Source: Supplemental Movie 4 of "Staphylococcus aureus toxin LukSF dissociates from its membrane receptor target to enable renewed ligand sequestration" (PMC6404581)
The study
The authors use live-cell single-molecule fluorescence microscopy to study how the two-component Staphylococcus aureus toxin LukSF (subunits LukS and LukF) interacts with its human target, the C5a receptor (hC5aR), in the cell membrane.

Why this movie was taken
It shows the receptor in the membrane of live human embryonic kidney (HEK 293T) cells stably expressing hC5aR fused to monomeric GFP (green). The caption mentions no toxin, so the cells are probably untreated. Single green channel, single panel, TIRF illumination, which excites only about the lowest 100-130 nm next to the coverslip. High-intensity 488 nm excitation is continuous, so the mGFP photobleaches during recording. The methods give 20 ms per frame and 150 nm per camera pixel for this type of imaging; the exported file may differ, and many of its frames are repeats. Displayed in real time. No clock or scale bar is visible in the frames checked.

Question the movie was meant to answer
How is the receptor distributed in the membrane of a live cell, and how does its signal behave over time?

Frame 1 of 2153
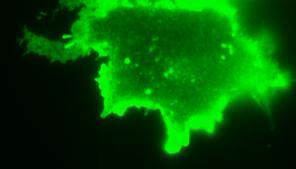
The HEK 293T cell spreads on glass and carries hC5aR-mGFP across its plasma membrane, so mGFP reports where the receptor lies within about 100 nm of the coverslip. hC5aR is a seven-helix, G-protein-coupled receptor. On neutrophils it senses the complement fragment C5a and drives chemotaxis, and LukS exploits it as a docking site before recruiting LukF to build a lytic pore. HEK cells are a stand-in host here. The paper's separate LukS recording shows the same cell outline, with labelled LukS on its lamella, protrusion and margins. The receptor may therefore already carry LukS, and this cannot be assumed to be a toxin-free resting state.

At the start, before much bleaching, the receptor covers the whole ventral membrane. A diffuse signal, too dense to resolve single molecules, fills the central footprint, and brighter puncta and short rods are scattered through it. The puncta could be receptor clusters, endocytic or exocytic vesicles, or small membrane folds; one frame cannot separate these. The lobed margins and protrusions are far brighter, probably because thin lamella lies close to the glass and upper and lower membranes both contribute, rather than because receptor is concentrated there. Toward one flank the signal turns hazy, suggesting membrane lifting off the glass, and a fine process like a retraction fibre also carries receptor. Continuous excitation will now test how this signal decays and whether the puncta move.

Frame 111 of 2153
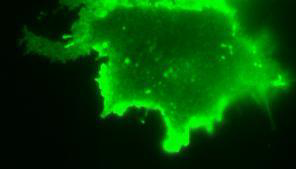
MGFP on the receptors is bleaching under continuous excitation faster than the cell reshapes. The diffuse ventral signal and the detached-looking lamella dim, while the outline holds. The brightest margins look little changed, but their display is near saturation, so loss there may be hidden.

Most central puncta and the rods near the hazy flank stay in place as they fade. That argues against freely diffusing receptors and favours anchored structures such as clathrin-coated pits, docked vesicles or fixed membrane folds. On the flank, fading haze leaves two puncta and a branched tip standing out. Bleaching probably unmasks them, though membrane settling closer to the glass could contribute.

Not everything is bleaching: midway through the interval a compact spot appears in the previously dim upper interior, then stays put and weakens. Another appears at the end of a thin process outside the lower margin. Each probably marks receptor-bearing membrane entering the evanescent field, perhaps a vesicle in the first case and a moving filopodial tip in the second.

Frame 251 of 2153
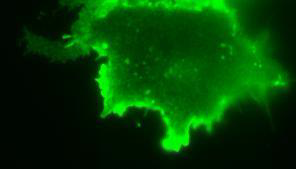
Bleaching still dominates, and it has now pulled most margins down from display saturation, confirming loss that was hidden earlier. The protrusion's terminal lobe and the steep side margin are still too bright to judge. The outline barely changes, so the fading reflects lost mGFP fluorescence rather than retreating membrane.

As the surface pool fades, a rounded diffuse patch is easier to see in the central footprint, with puncta around its edge. It is probably receptor-bearing membrane lying just above the ventral surface, although a closer apposition to the glass would look alike.

The puncta separate into two behaviours. The paired spots and hooked rod near the flank, and a few brighter central spots, hold position as they fade, consistent with anchored structures. Smaller central puncta rearrange: some disappear, others appear, and one becomes visible just inside the lower margin. These are probably mobile vesicles or clusters. The upper interior spot creeps only slightly as it fades; a second, fainter spot further inward is separate, because both are present at the end.

Outside the lower margin, the small receptor-bearing spot moves steadily away from the cell, supporting a moving filopodial tip.

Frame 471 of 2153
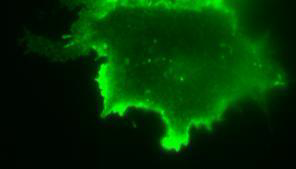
Receptor-bearing membrane still reaches the coverslip while resident mGFP bleaches. About two-thirds of the way through, a compact spot stands out in the central footprint, then stays put to the end. By the last frame several more stand out nearby, some in a loose row. They are brighter than the faded puncta around them, so bleaching of the background alone cannot explain them. Probably these are vesicles arriving from deeper in the cytoplasm, where weaker illumination spared their mGFP; clustering of surviving surface receptors is an alternative. No spreading halo is visible around the lasting spot, so fusion with the plasma membrane is not shown.

Near the end another punctum slides from near the centre into the upper interior. Its steady, one-way path fits a vesicle carried along the cytoskeleton better than blinking in place.

The paired spots and hooked rod near the flank fade in place, strengthening the case for anchorage. The isolated lamella and flank fibre dim towards background, while the main outline barely moves.

The spot outside the lower margin now dims and drifts sideways; its outward movement has not continued, leaving a swinging filopodial tip or a loose membrane fragment possible.

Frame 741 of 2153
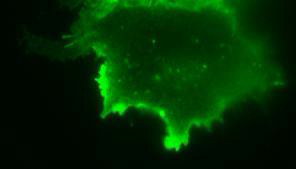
Receptor-bearing puncta now travel as well as appear and fade. One after another, at least three enter the footprint near the margin opposite the protrusion and run inward toward the central patch along similar, nearly straight paths, two early and one spanning the end of the interval. Another runs from near the centre into the upper interior and stops there, so it did not simply brighten in place. Such runs fit vesicles hauled along microtubules; in other cells dynein and KIFC1 carry early endosomes inward (PMC7737607). Neither motors nor vesicle identity are labelled here.

The lasting central spot fades roughly in place without a visible spreading halo, so bleaching or withdrawal from the evanescent field fits and fusion is not shown. Later a spot stands out toward the hazy flank and a broader one near the centre.

The edge also remodels. Where the concave lower margin meets the protrusion, a compact knot brightens while neighbouring membrane dims, so receptor-bearing membrane is probably folding or piling up there. The protrusion's terminal lobe draws in slightly on one side, perhaps through actin-driven retraction, though loss of saturated glow exaggerates it.

The hooked part of the flank rod fades, leaving a short straight remnant. Rods near the isolated lamella persist as that sheet dims, consistent with anchored folds or fibres.

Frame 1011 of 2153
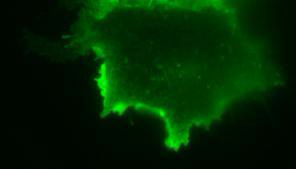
Receptor-bearing puncta brighten early across the central footprint and then dim as the mGFP pool runs down. A short row among them holds position while fading through most of the interval, suggesting docking or anchorage. Others move: one enters near the margin opposite the protrusion and runs steadily inward toward the central patch, covering about a quarter of the footprint's width before it fades. It follows much the same direction as earlier inward runs, as expected of an endosome or other carrier on a microtubule track. No spreading halo is visible, so fusion remains unproven, and lateral clustering could still explain some stationary spots.

The protrusion's terminal lobe loses its rounded bulge on one side and narrows, strengthening the case for local retraction, although dimming contributes. Along the concave lower margin beside the knot, a faint strip becomes visible outside the bright ridge, and the ridge itself shifts slightly outward. The edge is therefore probably advancing as a thin lamella there, not drawing inward. The knot persists without clear further brightening, consistent with a stable fold or adhesion point. Elsewhere, the outline holds while the isolated lamella and the flank remnant fade.

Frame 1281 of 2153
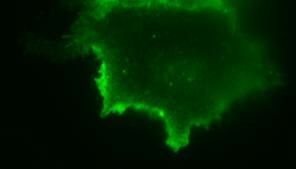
Receptor-bearing puncta are carried repeatedly along one route. Twice, a spot leaves the area beside the central patch, runs into the upper interior and halts at essentially the same place; the first stays faint, and the second is brighter and persists. The site therefore brightens by arrival of a second carrier, not by blinking. Shared path and stopping point suggest a common cytoskeletal track ending at a docking or tethering site.

The footprint is nearly empty of bright spots by mid-interval, then two compact ones appear near the centre with dimmer neighbours. One of the pair is soon lost; the other holds position and fades, consistent with a docked vesicle or confined cluster. Another spot slides a short way just inside the steep, bright side margin late on. With so much mGFP lost, some stationary spots could be only a few fluorophores. No fusion halo is visible.

Along the concave margin, the faint outer strip widens beside the knot and the edge there moves outward, favouring a thin lamella advancing. The ridge dims unevenly but stays continuous. The knot persists, consistent with a stable fold or adhesion point. The loose spot outside fades from view.

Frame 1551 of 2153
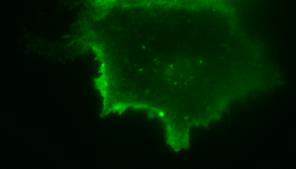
Receptor-bearing carriers now move in several directions under the membrane. A bright punctum enters near the margin opposite the protrusion and runs inward to the edge of the diffuse central patch, crossing a distance of about a quarter of the footprint's width. Meanwhile another runs from the interior toward the steep side margin; what is probably the same one then returns most of the way and pauses. Vesicles reverse like this when dynein and kinesin work on one cargo (PMC10662051); free receptor diffusion or blinking would not give such steady paths. A spot near the protrusion's base moves back and forth, then into the protrusion.

Other puncta hold still, including one just inside the steep side margin and several around the patch. The patch loses only about 5% of its signal while surrounding membrane loses about 14%, so it probably has a protected or refilled receptor pool. It may be intracellular membrane close to the glass.

The concave ridge forms a thinner, smoother arc. Such arcs often mark tensioned actin between adhesions. The strip beside the knot resolves into a small rounded lobe, making a local ruffle or bleb as plausible as an advancing lamella. The protrusion's terminal flare draws in late, supporting continued retraction.

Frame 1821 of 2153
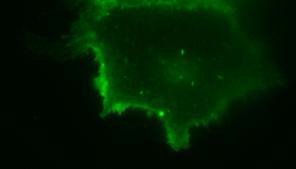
Receptor-bearing puncta mix travel with pauses. The group around the diffuse central patch thins out first. Two spots are seen near the upper side margin: one stays close to its site and fades, while the other slides in from the interior before settling. A third punctum enters near the margin opposite the protrusion and runs inward until it fades. Several later spots also arrive by moving: one leaves the patch's lower edge and stops a short way out, and the brightest, elongated one emerges from the opposite edge, moves outward and pauses. Another above the concave margin brightens and then holds still. Movement followed by a long dwell fits vesicles delivered to docking or tethering sites. The elongated one could be a short tubular carrier or two neighbours. No fusion halo is visible.

The central patch holds its brightness as its puncta change, and carriers are now seen leaving its edge, consistent with a separate membrane compartment lying close above the glass that exchanges traffic with the surface.

The small lobe beside the knot shrinks and dims, favouring a transient ruffle or bleb over an advancing lamella, though bleaching contributes. The knot stays bright and fixed while the arc thins, supporting an anchored fold. The protrusion mainly dims, with no clear further retraction.

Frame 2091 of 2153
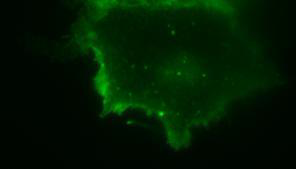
The cell margin now brings a thin receptor-bearing process into view at the glass. Outside the concave margin, an isolated spot appears first; a faint shaft then shows behind it, curving back toward the base of the protrusion. This order fits a filopodium or retraction fibre settling tip-first into the evanescent field, with its mGFP spared while it lay higher. The tip drifts slowly back toward the cell before coming to rest, so the process is drawing in or swinging rather than growing. A drifting membrane fragment is less likely now that a tail is visible.

Inside the cell, receptor carriers still move. The elongated spot beyond the central patch keeps drifting outward as it fades. A new broad spot enters near the margin opposite the protrusion, runs inward, sharpens and stops, as expected of a vesicle that is transported, approaches the glass and docks. Several puncta gather around the patch, then thin out, and one beside it stays fixed. No fusion halo is visible.

The patch loses only about 4% of its signal while nearby membrane loses about 14%, so receptor there is probably shielded from bleaching or replaced. The knot and arc persist.

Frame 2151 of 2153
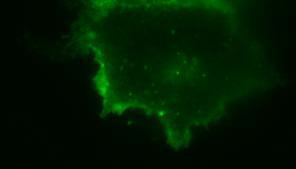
Receptor-bearing membrane keeps changing locally to the end, while the cell's attachment to the glass barely alters. Beside the central patch, a compact spot brightens early, then becomes fainter and broader, leaving a hazy cluster. Fusion should send receptor outward as a growing ring, but the surrounding signal does not rise as the peak falls, and the brightest point shifts a short way. A carrier that moves and partly leaves the evanescent field, with weak neighbours, fits better. The main patch spot holds its place, and the upper-interior spot fades without moving, consistent with docked or confined receptor losing mGFP.

Outside the concave margin, the process loses its shaft first while its tip stays put and dims. The tip therefore probably remains on the glass, with bleaching or slight lifting hiding the thinner shaft. The knot and arc persist.

Across the movie, receptor occupies a broad, bleaching membrane pool, a few puncta that stay fixed for most of the recording, and others that run along steady paths, pause and are replaced. Bleaching and blinking cannot produce those runs, so vesicle traffic very probably contributes, although the carriers are unlabelled.

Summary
The HEK 293T cell carries hC5aR-mGFP across its ventral membrane while vesicle-like carriers move receptor beneath it. At frame 1 a broad receptor pool fills the footprint, with brighter lobed margins and scattered puncta. Bleaching dominates early: by frame 471 the diffuse pool keeps about half to 60% of its signal and the isolated lamella about a third, while the outline mostly holds.

As the pool fades, puncta become easier to follow. Some stay fixed for most of the movie. Others run steadily inward from the margin opposite the protrusion (near frames 525-601, 713-775, 913-1009, 1365-1461, 1669-1741 and 1989-2021), or move between the central patch and the periphery. Runs near frames 1109-1149 and 1209-1241 end at the same site. No convincing fusion is seen.

A diffuse central patch is distinct by frame 251 and barely dims after frame 1413, while its surroundings lose about a quarter of their signal. The margin remodels slowly: a knot forms at the protrusion's base by frame 741, the terminal lobe narrows between frames 471 and 1551, and a process appears near frame 1845. Frame numbers serve as times because repeated frames make elapsed seconds uncertain.

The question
The movie answers partly. The receptor lies across the whole ventral membrane as a diffuse pool plus puncta, rods and bright margins (frame 1). Margin brightness may reflect membrane geometry rather than enriched receptor. The diffuse signal falls steeply, then slowly (frames 1, 471, 1011, 2151), as expected from mGFP bleaching plus slower-fading or replaced receptor. Puncta include fixed and clearly mobile ones, in line with the authors' caption, which describes mobile foci emerging after exposure. Loss of signal does not show loss of receptor. The movie does not establish receptor number per punctum, oligomeric state or diffusion rate. The paper's LukS recording shows this same cell with LukS bound, so this movie is not a secure toxin-free control, and it shows no effect of LukSF.

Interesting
1. Receptor puncta run along repeated, nearly straight paths. They could be endosomes on microtubules; in other cells dynein and KIFC1 carry early endosomes inward (PMC7737607). I am confident in the directed movement, less so in vesicle identity. If LukS was bound, it could matter: leukotoxin enters neutrophils with the receptor (PMC5308273). Tests: Rab5 and Rab11 markers, nocodazole, dynein inhibition, and the same imaging before and after LukS.

2. The central patch holds its signal while surface membrane bleaches, and its excess over its surroundings grows from about frame 1413. Unmasking by bleaching alone would not raise that excess. It could be Golgi or a recycling compartment receiving and sending carriers, or membrane moving closer to the glass. Confidence is moderate that it is protected or refilled, low on identity. Tests: Golgi and Rab11 markers, and photoactivation of patch receptor.

3. The knot persists where the concave arc meets the protrusion, which narrows nearby. It could be membrane folded at an adhesion under actin tension. I am confident that it persists, but less sure of its cause. Tests: paxillin and actin markers, a uniform membrane dye to separate folding from receptor enrichment, and myosin II inhibition.

